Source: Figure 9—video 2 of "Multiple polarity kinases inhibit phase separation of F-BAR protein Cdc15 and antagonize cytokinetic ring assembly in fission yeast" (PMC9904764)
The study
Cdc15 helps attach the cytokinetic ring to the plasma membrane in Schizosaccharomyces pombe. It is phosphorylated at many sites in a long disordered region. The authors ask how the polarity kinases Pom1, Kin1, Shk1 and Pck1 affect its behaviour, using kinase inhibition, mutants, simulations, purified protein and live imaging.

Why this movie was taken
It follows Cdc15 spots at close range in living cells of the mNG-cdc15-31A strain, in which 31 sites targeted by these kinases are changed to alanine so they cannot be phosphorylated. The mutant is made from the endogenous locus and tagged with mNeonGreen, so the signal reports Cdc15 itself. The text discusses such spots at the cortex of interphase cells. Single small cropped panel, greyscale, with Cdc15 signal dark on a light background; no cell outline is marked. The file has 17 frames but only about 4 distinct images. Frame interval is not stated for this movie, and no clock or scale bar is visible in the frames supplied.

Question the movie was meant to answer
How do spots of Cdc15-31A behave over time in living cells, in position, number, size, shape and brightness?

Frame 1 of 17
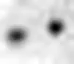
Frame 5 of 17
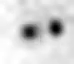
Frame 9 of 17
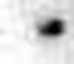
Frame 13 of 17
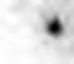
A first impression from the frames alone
Two Cdc15-31A clusters become one: approach, joined elongated body, then a single near-round spot. The frames show two separate clusters, then the same two closer together, then one continuous asymmetric body with signal close to their sum, then one compact spot. A cluster whose disordered region cannot be phosphorylated at polarity-kinase sites would be expected to self-associate more strongly, and joining followed by rounding suggests a fluid assembly rather than a fixed membrane scaffold. This is inference: the same order could come from two solid patches that overlap below the resolution limit, after which one disappears.

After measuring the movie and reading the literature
Two Cdc15 spots meet; one spot remains
In one 12-second clip, two spots of an unphosphorylatable cell-division protein meet and one is left; the authors show this themselves as apparent fusion, and the pictures cannot tell liquid-like fusion from two spots overlapping and one fading.

Cdc15 is a membrane-binding scaffold of the fission yeast division ring. When 31 polarity-kinase sites cannot be phosphorylated, it gathers in bright spots at the cortex. The finding says two such spots approach, join and become one rounded body, as liquid drops would.

The order of events is real, in one event of one. The file has four different images. A left spot moves about 14, then 12 pixels towards a right spot that hardly moves. The third image shows one elongated body with about the summed signal (80.3k against 78.2k); the fourth shows one nearly round spot.

The tests that would show fluidity, namely mixing, focus and many encounters, cannot be run on this file. Those that can be run do not decide. Two unchanged spots about 10 pixels apart reproduce the elongated image as well as one ellipse does, and give its aspect ratio. Each spot is about one raw pixel in sigma, so rounding cannot be judged.

The last spot is dimmer than the pair: 63-79% of the third image by threshold and whole-frame sums, less by one-Gaussian fit. In a small aperture it equals the right spot alone. A real droplet fusion in vitro, measured alike, keeps 94% of its signal and relaxes from aspect ratio 1.92 to 1.18. But other results pull the other way. The last spot is larger than the right spot alone at one threshold, fits leave 19-48% of the left spot in place, and in the in vivo fission clip fitted totals fall from 101k to 64k while thresholded totals rise from 57.7k to 71.7k. The loss is therefore suggestive, not shown.

I narrowly prefer overlap followed by loss of much of one spot (45%) over coalescence with some signal lost (40%). Cdc15 is also listed among endocytic proteins, so moving or vanishing patches remain possible (10%); no marker tests this.

The paper already presents the event. The movie is captioned as apparent fusion, Figure 10C prints the four images over 0 to 12 s, and the text speaks of "some liquid-like properties". Figures 5, 7, 9, 10 and Figure 5 supplement 1 plot no signal through an encounter. The imaging settings found do not match a 12 s series, so defocus stays open (inference).

Nothing new is established: this is the authors' own illustrated event, and no claim extends beyond this single clip. Fast volumes with an endocytic marker, or photoconversion of one spot, would decide.

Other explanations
1. Liquid-like coalescence, with some signal lost to focus, bleaching or dissolution: about 40%. For: near-additive frame 9; extra signal in frame 13 over the right spot; purified dephosphorylated Cdc15-IDR-SH3 droplets fuse and partly recover after bleaching. Against: reduced signal; contact not needed to explain frame 9; spot sigma (5-6 video px) is about one raw pixel of Fig 10C by eye, so rounding cannot be judged. Untested: mixing.
2. Endocytic patches carrying Cdc15 that cross and leave: about 10%. For: a table in PMC6908435 lists F-BAR Cdc15 among endocytic proteins; directed motion. Against: no endocytic marker; Fic1 and Rlc1 join 31A condensates, suggesting ring-type clusters. Untested here.
3. Display or contrast change making frame 13 look dim: about 5% as the whole account, but it may contribute. Against: the last image looks the same in Fig 10C, though that figure may share the scaling.

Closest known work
PMC9904764 (source; opened in passages and figures): same event, same images, same hedged fusion reading; signal through the event is not measured. Nearest.
PMC10517346 (opened in passages): follow-up; repeats the phase-separation conclusion, no fusion test in passages read.
PMC6908435 (opened in passages): Cdc15 listed as an endocytic protein; some GFP-Las17 patches appear to split late. No 31A, no merging. It cites Arasada and Pollard 2011, not opened.
PMC9467510 (not opened; search abstract only): cytokinesis nodes as unit assemblies.
Left as new: only an unproven caution that signal may not be conserved in this one clip.

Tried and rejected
Pixel-template overlap of frame 1 or 5 spots onto frame 9: rms 22-23 and at the search edge, replaced by parametric spots. Steady bleaching: unlikely, no fall from frame 1 to 9. Rounding as evidence of fluidity: simulated overlap at 10-12 px gives aspect ratio 1.46-1.66, as observed. Fission clip as a clean conservation control: withdrawn after the fitted totals fell from 101k to 64k. Source-data images were not in the sandbox.

